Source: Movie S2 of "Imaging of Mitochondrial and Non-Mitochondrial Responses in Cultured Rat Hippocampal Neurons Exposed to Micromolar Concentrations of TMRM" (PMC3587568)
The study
The authors use two-photon time-lapse imaging to examine how cultured rat hippocampal neurons, grown on a bed of glial cells for 12 to 30 days, behave when stained with micromolar concentrations of TMRM, much higher than is usual for cultured cells.

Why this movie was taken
It goes with a figure following TMRM signal over time in three neurons within a cluster. Cells were stained with 25 µM TMRM for 15 min, washed, and examined 3 h later, all at room temperature (20–22°C). TMRM is a cationic, membrane-permeable dye that stains mitochondria; its brightness depends on the amount of dye and on quenching, which is strong in mitochondrial membranes. It is the only marker. Single panel; the display runs from black through red and orange to yellow-white, presumably dim to bright (no colour key given). The printed clock runs from 0 to 1817 s; the minute label reads 29 at the end, a slight mismatch. No scale bar is visible in the two frames supplied.

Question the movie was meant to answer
Does TMRM fluorescence in individual neurons stay stable or change over about half an hour, and if it changes, where, how fast, and with what relation between cells?

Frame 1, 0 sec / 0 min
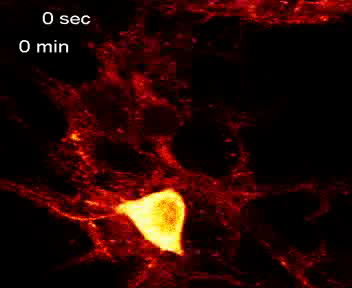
This is a small cluster of cultured hippocampal neurons on a glial bed, each cell holding TMRM according to two voltages in series. The negative plasma membrane draws the cation into the cytosol, and the far more negative mitochondrial inner membrane, kept polarized by respiratory proton pumping, concentrates it again in the matrix. After loading at 25 µM, matrix dye is probably crowded enough to quench, so brightness is not a simple voltage readout: mitochondria that depolarize can release dye and make a cell brighter, whereas later loss across the plasma membrane would dim it. The half hour of imaging tests whether each neuron holds its dye steadily or shifts state, alone or with its neighbours.

The cells already differ sharply. One tapering neuron has a soma close to the top of the display range, with a dimmer but clearly stained oval, probably its nucleus, suggesting that dye fills the cytosol and nucleoplasm as well as mitochondria. Around it, the cluster and neurites carry weak, granular TMRM, consistent with dye held in mitochondria, and rounded dark areas probably mark poorly fluorescent somata or nuclei. The bright neuron may have dequenched its dye before filming began, or simply accumulated more; one frame cannot distinguish these.

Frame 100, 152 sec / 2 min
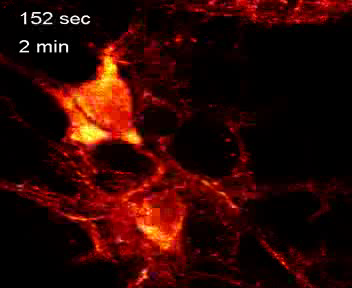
Two neighbours now release dye while the first neuron loses it, so brightness looks like a passing cell state rather than a fixed difference in loading. TMRM first flares at about 118 s in the outer process of one neuron and moves down its flank, reaching the edge of its still dark nucleus by 152 s. A second neuron, kept apart from that flank by a dark seam, lights from about 140 s near its branched process and fills, nucleus included, in roughly 20 s. Both spreads suggest mitochondria depolarizing in sequence and releasing quenched dye, perhaps through permeability transition driven by calcium or light-generated oxidants; in mouse myotubes, illuminating TMRM alone triggers reversible depolarizations [PMC4244163]. The movie cannot identify the trigger.

The first neuron holds its signal for about 50 s, then dims unevenly and with brief rebounds over more than a minute, nucleus included. Its dye may be leaving across the plasma membrane or being recaptured and requenched by repolarizing mitochondria; bleaching may contribute. A thin neurite between the first and second cells lights at about 139 s, just before the second soma, so signalling through neurites remains possible, while the seam argues against open cytoplasmic exchange.

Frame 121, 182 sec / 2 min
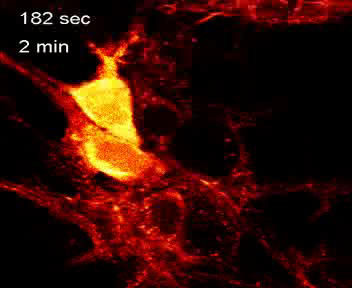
The third neuron, pressed against the second, carries its release from the flank into its soma while the first completes its return, so the cluster runs overlapping but separate cycles. TMRM in the third cell reaches the near edge of the nucleus, floods the nucleus at about 172 s together with the cytoplasm beside it, and approaches the far pole by 182 s, while the outer process and flank dim behind it. That order fits a travelling zone of mitochondrial depolarization with repolarization following in its wake, and nuclear signal appearing as released, dequenched dye diffuses in. Because this wave set out from the outer process before the second neuron lit, the second cell cannot have started it.

The first neuron clears in an orderly way: its nucleus darkens, the remaining signal shrinks toward a process at the far pole, and granular cytoplasm returns. This favours mitochondria repolarizing in sequence and recapturing dye over bleaching, though plasma-membrane loss may contribute. The second neuron stays filled. Contact may help recruit neighbours, but a shared stress such as illumination could also do so.

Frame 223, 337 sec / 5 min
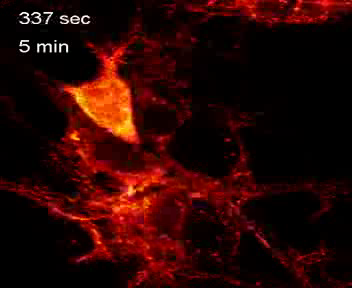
The second neuron is fluctuating between states rather than completing one cycle, while its neighbour, the third, finishes its bright phase. By 206 s the third neuron's TMRM has spread into an extending process. Its nucleus and cytoplasm then fade unevenly, leaving bright regions near opposite poles at 310 s. By 337 s the nucleus is dark and granular cytoplasm has returned, probably because repolarized mitochondria have recaptured and quenched the dye, though efflux may contribute.

The second neuron dims, partly recovers, and dims again; at 285 s it brightens near its branched process, and by 310 s signal persists in those branches while the soma is dim. Its soma is bright again at 337 s. This argues that much of its dye stays inside and that mitochondrial groups repeatedly release and retake it. Its weaker signal than at 182 s could mean partial release, dye loss or bleaching. The neurons' opposite end states argue against simple synchrony or a shared focus change, but not against local signalling.

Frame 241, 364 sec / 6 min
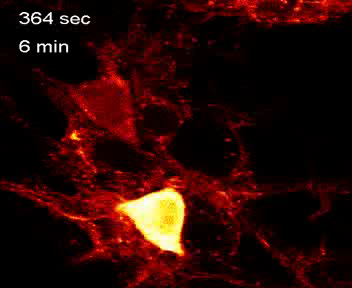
The first neuron is flaring again, so the bright state is repeatable and its mitochondria must have held or regained much of their dye. Granular TMRM brightens on one flank of the nucleus at 337–340 s, forms a bright crescent by 346 s and a ring by 352 s. The nucleus rises within a few seconds of that ring, staying dimmer, and is filled by about 358 s, before the soma approaches saturation at 364 s. This again fits mitochondria depolarizing in sequence, with released dye dequenching and diffusing quickly into the nucleus. The return to near-maximum brightness argues that the earlier dimming was mostly recapture and requenching, not bleaching or permanent loss.

The second neuron meanwhile fades from its lower pole and centre toward its branched process, where signal briefly persists at 358 s. Its smooth, faint nucleus suggests that recapture is incomplete. The opposite changes overlap in time, but the third neuron, beside the second, stays dark, so coupling is unproven and direct dye transfer unlikely.

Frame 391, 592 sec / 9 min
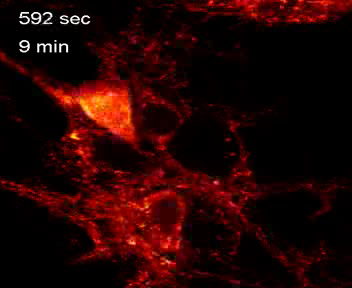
The first neuron has completed a second, longer bright phase, again by taking its dye back up. Its cytoplasm stays bright to about 480 s while the nucleus dims, then TMRM recedes unevenly: at 516 s the lower flank is granular while the upper rim remains bright, and the lower flank and pole relight briefly near 534 and 570 s. By 592 s the nucleus is dark within granular cytoplasm. Mitochondria are probably repolarizing region by region and drawing free dye from cytosol and nucleus, with some groups releasing it again, though some loss cannot be excluded.

The second neuron first completes its unfinished recovery, its nucleus dark by 401 s, and rests until about 530 s. Release then appears first in the thin neurite that runs from its lower pole toward the first neuron, lit at its bend by 528 s and along its length by 540 s; the second soma's lower pole follows at about 546–560 s, the centre near 588 s, and the branched process is still mostly dim at 592 s. This direction differs from the cell's first flare, so its starting site varies. The neurite lights while the first neuron is recovering and could carry a signal, but which cell it belongs to is uncertain.

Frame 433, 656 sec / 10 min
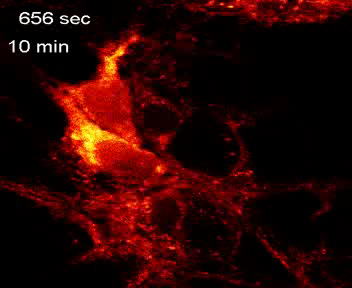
The second neuron completes the rise of its flare and begins recovery as its contacting neighbour, the third, re-enters the bright state. Near-maximum TMRM fills the second soma by 601 s and reaches its branched process by about 607–614 s, so its weaker signal at 337 s was more likely partial release than permanent dye loss or bleaching. Its centre dims from about 635 s. By 656 s its soma is smooth and much dimmer while the branches stay bright, probably because mitochondria there recover later; the missing granularity suggests recapture is incomplete.

The third neuron repeats the route of its first release. What is probably its outer process is lit when the interval opens, its flank brightens at about 607 s, the soma edge beside the second neuron at 640 s and the nucleus at 655 s, fitting a depolarization wave that takes more than a minute to travel inward. This time the second cell's onset came first by about 30–40 s, whereas in the first round the third led, so the order within the pair is not fixed and local recruitment is only one possibility beside shared illumination stress. A dark seam between the somata argues against open cytoplasmic exchange. The first neuron stays at rest, so recruitment is not cluster-wide.

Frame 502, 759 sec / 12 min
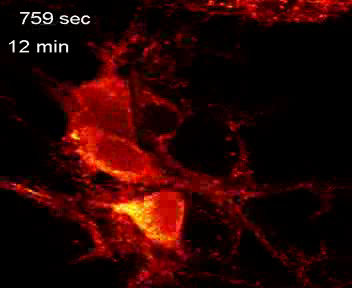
The bright state passes through all three neurons in this interval, and each cell is at a different stage of its cycle. The third neuron completes its flare: by 674 s TMRM fills the nucleus and is near maximal at the pole opposite the process where it began, and by about 680 s it extends into the neurite there. This again fits depolarization crossing the cell, about 85 s from one end to the other. Its nucleus then dims ahead of the cytoplasm, leaving mainly a bright rim by 759 s, as mitochondria probably recapture dye.

The second neuron interrupts its recovery with another flare, bright by 693 s and in its branches by 708 s, then fades to a smooth, faint soma. This follows the third neuron's peak, so any local influence may run both ways; equally, incompletely repolarized mitochondria may simply have released dye again.

The first neuron shows a weak nuclear rise from about 715 s, then brightens around its nucleus at 744 s and along its tapering cytoplasm by 759 s, roughly 400 s after its previous onset. The weak rise starts about 50 s after the third neuron's nearby pole lights, so prompt contact-driven recruitment looks unlikely and an intrinsic cycle likelier, though a slow signal is not excluded.

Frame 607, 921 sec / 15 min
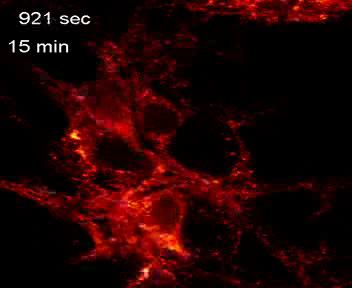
The first neuron runs its third bright phase on film, and the way it ends suggests how its mitochondria retake dye. The soma goes from dim to near maximal in about 30 s and is full, neurite included, by 787 s, so little dye has been lost for good. From about 845 s the nucleus, which has no mitochondria, dims while the tapered cytoplasm stays bright to about 890 s, probably because repolarizing mitochondria are already drawing in free dye but have not yet packed it densely enough to quench. Between 893 and 921 s the cytoplasm drops to granular signal, with a brighter remnant at the far pole, as in its first recovery.

The third neuron's recovery is interrupted by a partial release: its flank beside the second neuron flares at about 762 s and the bright zone moves outward along its process by 798 s, while its nucleus keeps darkening and is dark by 842 s. Some mitochondria can evidently release again without recruiting the rest, perhaps because those around the nucleus are still refractory. The second neuron's nucleus is dark by 787 s. The thin neurite between it and the first neuron lights near 900 s as the first recovers, and a smooth rise in the second soma at 921 s, beside its border with the third, may begin another release.

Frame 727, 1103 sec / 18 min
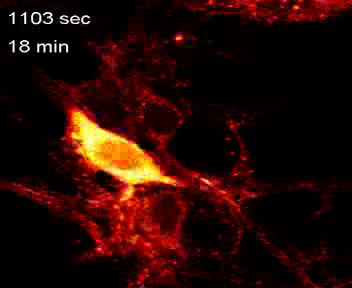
The second neuron runs a complete cycle, and the third flares only after it has faded, which weakens the case for contact-driven recruitment. The glow at the second cell's border with the third stays weak and spreads smoothly across the soma by 936 s; a rapid rise follows at about 943–949 s, slightly brighter first toward the upper pole, and the branched process joins by about 956 s. A limited release thus precedes a nearly whole-soma one. Recovery now ends at the lower pole, still bright at 1012 s, rather than in the branches, so the order in which its mitochondria repolarize is not fixed. Its nucleus is dark again by 1073 s.

The third neuron reverses the direction of its earlier waves. A faint smooth rise by 1073 s is strongest toward the pole away from its outer process; that pole and the nucleus brighten at about 1087 s and the flank by 1098 s, leaving the soma near maximal at 1103 s with the process still filling. Nuclear filling recurs after roughly 430–480 s, but the second neuron's lead is now about 150 s. Separate intrinsic cycles, perhaps set by mitochondrial recovery time, now seem likelier, though a slow signal remains possible. The first neuron finishes recovery and rests.

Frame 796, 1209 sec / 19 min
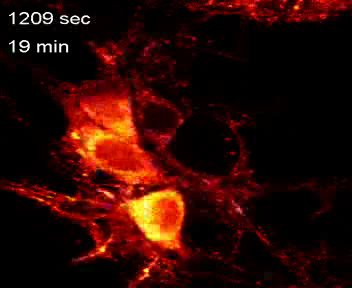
All three neurons are now dequenched at once, but at different stages, which looks more like separate cycles drifting into overlap than one shared event. The first neuron begins a flare for the third time on film, about 375 s after its last onset. A faint smooth rise from about 1100 s, already reaching the nucleus, becomes near-maximal TMRM by 1136–1141 s in cytoplasm and nucleus together. This fits a small initial release followed by widespread mitochondrial depolarization. By 1209 s its nucleus and lower pole have dimmed, so some mitochondria are probably retaking dye.

The third neuron's bright state spreads outward into its process, and is also in the neurite at the other pole, by about 1120 s. Its nucleus dims by 1173 s, and its cytoplasm drops sharply only after 1191 s, so dye recapture again probably precedes requenching.

The second neuron brightens from its border with the third at 1173 s and is smoothly lit by 1209 s, roughly 250 s after its last onset, well short of its previous interval. Its rhythm is therefore not fixed, and its starting border still allows local signalling.

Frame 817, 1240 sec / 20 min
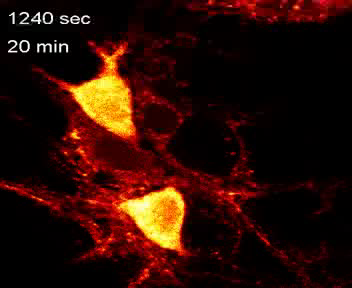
The second neuron crosses from partial to near-complete dye release, and the main wave starts at the pole facing away from the third neuron. The earlier glow along their shared border weakens by 1219 s. TMRM then brightens on the opposite upper flank, is near maximal at that pole by 1228 s, sweeps back to the border by about 1238 s and lights the branched process by about 1230–1240 s. As in the first neuron's last onset, a weak smooth rise precedes a rapid one, suggesting that some mitochondria release dye before a regenerative depolarization recruits the rest. The border start at 1173–1209 s was therefore only a precursor, and is weaker evidence for local signalling.

The third neuron is simultaneously close to completing recovery, its nucleus faintly lit and its cytoplasm granular by 1240 s. The fall and rise coincide, but the wave's direction argues against dye passing directly between them.

The first neuron's nucleus and lower pole, dimmer at about 1210 s, brighten again by 1235 s, so groups of its mitochondria probably retook some dye and released it again before true recovery.

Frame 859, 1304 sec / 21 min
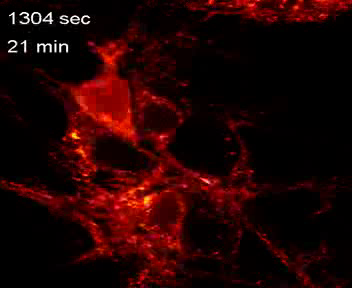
The first and second neurons recover together, and the third finishes taking up its free dye, so the cluster moves toward rest. In the first neuron, the nucleus dims further by 1252 s and the cytoplasm next to it by 1261 s, while the tapered and lower poles stay bright until about 1282 s. By 1304 s a dark nucleus lies in granular cytoplasm. This fits region-by-region repolarization, with mitochondria recapturing and requenching dye last at the poles.

The second neuron holds its peak for only about 30 s, against about 100 s in the first, so the depolarized phase has no fixed duration. Its branches dim by 1261 s, then its soma; the pole bordering the third neuron remains brightest at 1282 s. The branches relight near 1293 s as the soma fades, probably a local second release that does not spread inward. Its smooth, still-lit nuclear region at 1304 s suggests incomplete recapture. Onsets about 80–100 s apart but overlapping recoveries could be coincidence or a shared influence; the thin neurite between these two cells lights again near 1277 s, while both are recovering.

The third neuron's nucleus darkens by 1252–1261 s.

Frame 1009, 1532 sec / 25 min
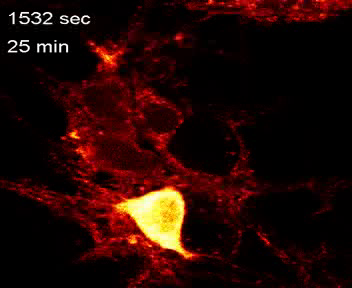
The cluster rests together for the first time on film, then the first neuron starts another cycle alone. By 1343 s the second neuron's nucleus is dark within granular cytoplasm, so its mitochondria have finished recapturing dye, and all three cells stay quiet until at least 1456 s. The first neuron's lower pole then brightens at 1481–1499 s, with a weak, smooth rise that includes its nucleus; its tapered cytoplasm takes over from about 1505 s, and soma and nucleus fill together by about 1523 s. This again fits limited early release followed by widespread mitochondrial depolarization.

The first neuron's rapid rises are now about 400, 375 and 380 s apart. Such regularity, with no bright neighbour beforehand, favours an intrinsic cycle, perhaps paced by mitochondrial recovery. Its undiminished peak again suggests that little dye is lost.

The third neuron's nucleus glows faintly from about 1490 s and still at 1532 s, possibly a precursor about 460 s after its last onset. The second neuron's branches brighten while its soma stays mostly dark, suggesting local release; about 360 s have passed since its last onset, more than the 250 s before it, so its rhythm is irregular.

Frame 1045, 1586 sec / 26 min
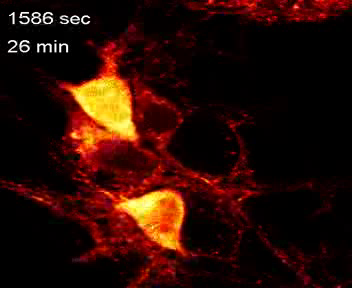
The second neuron undergoes another whole-cell release, and this time the wave starts beside the third neuron, which soon begins its own. The glow in the second cell's branches fades by 1541 s, so that local release did not sweep inward. Instead, TMRM rises weakly across its soma, flares at the pole beside the third cell by 1550 s, spreads along their border by 1559 s and fills soma and nucleus by 1568 s. A limited release again precedes rapid, probably regenerative, mitochondrial depolarization.

The third neuron brightens along its outer and bordering flanks from about 1568–1577 s, its nucleus still only faintly lit. A second-then-third delay near 20–30 s keeps local recruitment possible, but the third was also due by its own rhythm, and the faint nuclear glow it already carried at 1532 s persists and strengthens, so its release had probably begun weakly before the second neuron's.

The first neuron's nucleus dims, then its adjacent cytoplasm by 1586 s, consistent with early dye recapture.

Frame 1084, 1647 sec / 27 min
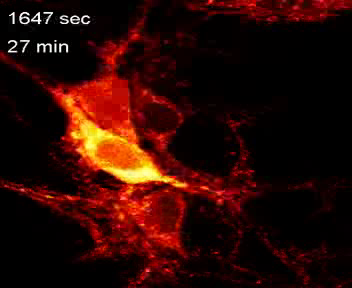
The third neuron carries its release from flank to far end while the other two take their dye back. Its TMRM rises first along the outer and bordering flanks and spreads both ways, into the outer process and the nucleus by about 1602 s, to the opposite pole by about 1610–1617 s and into the neurite there by 1617–1626 s. Taking roughly 40–50 s to cross one soma is far too slow for plasma-membrane electrical spread, and fits mitochondria recruiting one another, perhaps through calcium or oxidants; in heart cells, depolarization waves of this kind have been modelled as oxidant release passing between mitochondria [PMC2813265]. The onset comes about 500 s after its last, close to its own earlier intervals, so recruitment by the second neuron remains unproven.

The first neuron's nucleus dims further, signal lingers at its tapered pole until about 1626 s, and granular cytoplasm returns by 1647 s. The third neuron's short process, lit beside that pole, does not re-excite it; the recovering mitochondria may be refractory.

The second neuron fades unevenly, partly relights near 1630 s, then drops sharply after 1635 s; its soma is still smooth and its nuclear region lit, so recapture is probably incomplete.

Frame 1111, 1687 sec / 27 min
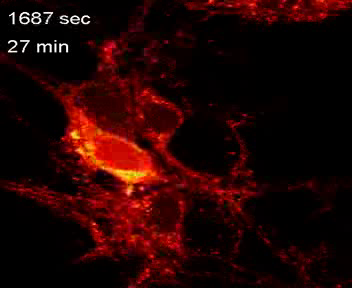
The third neuron begins taking its dye back, region by region, and the order does not follow the wave that released it. Its neurite, the last part to light, is the first to dim, fading by 1665–1671 s after about 40 s. The outer process and then the soma follow at about 1675–1685 s; the lower edge, lit late, is still among its brightest parts at 1687 s, while the flank that lit early is dimmer. How long mitochondria stay depolarized therefore probably depends on local conditions; small volume and high surface area may help the neurite clear dye, by recapture or efflux.

The soma stays bright until 1671 s, then turns granular and drops along its border with the second neuron by 1687 s. The nucleus has dimmed but is still smoothly lit, about as bright as that bordering cytoplasm, so mitochondria there are probably requenching dye before the free pool is cleared.

The second neuron finishes recapture: its soma darkens by 1659 s, leaving a dark nuclear region and granular signal at its edge. The first stays at rest.

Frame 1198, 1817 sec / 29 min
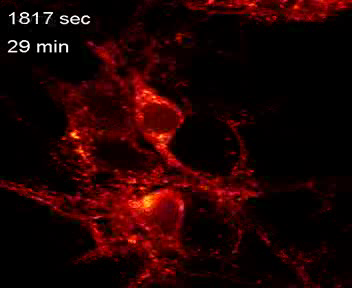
The first neuron starts a new release as the third completes its recovery, so the movie ends with the cycles still running. A patch beside the first nucleus, on the flank facing the third cell, brightens by 1796 s and is intense by 1817 s, with smooth TMRM spreading along the upper rim and into the nucleus. This again fits local mitochondrial depolarization, though the cell is not yet filled. The weak nuclear rise comes about 320–330 s after the matching stage of the previous cycle, against 370–405 s before, so the rhythm is looser than it seemed.

The third neuron's nucleus and most of its cytoplasm dim by 1708 s; its lower pole holds out, then clears by 1732 s. The very dark nucleus fits nearly complete dye recapture. Puncta beside the outer flank are as bright as when the cell was at rest, so they are not left over from this release.

The second neuron stays dark. A fourth, smaller neuron beside it, with granular cytoplasm around a dark nucleus, has been brightening slowly since about 1030 s and now does so faster, its cytoplasm more than doubling, its nucleus rising too and its upper process lit by 1817 s. The steady signal of the surrounding glial bed argues against a focus or display change. This may be limited early release, or further accumulation of dye.

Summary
Each neuron probably keeps TMRM concentrated and quenched in polarized mitochondria. When mitochondria depolarize in sequence, they release dye that dequenches and fills cytosol and nucleus; repolarization draws it back, and granular cytoplasm returns around a dark nucleus. The first neuron was bright at 0 s, dimmed by about 180 s, and flared again from about 340, 744, 1121, 1495 and 1796 s, the last flare unfinished. The third flared from about 118, 585, 1073 and 1568 s. The second flared fully from about 140, 546, 921, 1173 and 1545 s, with partial releases between. All three were bright at different stages near 1209 s and quiet together from about 1343 to 1456 s. Near-maximal repeat peaks argue against bleaching or net dye loss as the main cause of dimming. A fourth, smaller neuron beside the second only brightened slowly, from about 1030 s.

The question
TMRM is not stable in these neurons; it switches repeatedly between dim granular and bright diffuse states. The movie answers this clearly. The change is cell-wide, spreading through soma, nucleus and nearby neurites. Soma filling takes about 20–50 s, bright phases last from about 70 s to over three minutes at half height, and recovery is uneven. Frames at 0, 364 and 1532 s show the first neuron bright, and 1103 s shows it resting while the third is bright. Relations between cells are answered only partly. The cells are not synchronous, and in the touching pair the third led by about 25 s in the first round but followed by about 30–40, 150 and 20–30 s later. A thin neurite between the first and second cells lit near 139, 540, 898, 1277 and 1559 s, each time while the first was recovering and three times just before the second filled. Mitochondrial depolarization, its trigger and any coupling are inferred.

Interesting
The release wave in the third neuron changes direction. It ran from the outer process inward to the far neurite in about 80 s in the first two rounds, from the far pole outward in the third, and both ways from the flank in the fourth. No single site paces the cell. The order is clear, the carrier is not; test with calcium imaging and oxidant scavengers.

The nucleus fills within a few seconds of the cytoplasm beside it and then stays dimmer, about four-fifths as bright; in two of the first neuron's four later recoveries it dims up to a minute before the tapered cytoplasm. Nuclear TMRM may report free dye, while cytoplasm also reports mitochondrial dye. Moderately sure; test with a matrix marker insensitive to voltage, and FCCP to force release.

Recurrence differs by cell: about 320–405 s in the first neuron, 430–510 s in the third, 270–440 s in the second. Mitochondrial recovery, oxidant build-up or imaging stress could set the interval. The difference is clear, the cause is not; test by varying laser dose, and with antioxidants and cyclosporin A.

The fourth neuron never flared, yet by 1817 s its cytoplasm has more than doubled in brightness, still granular, and its nucleus is slightly lit. It may be releasing dye slowly, or accumulating it. Low confidence; test with longer recording and a separate plasma-membrane voltage reporter.

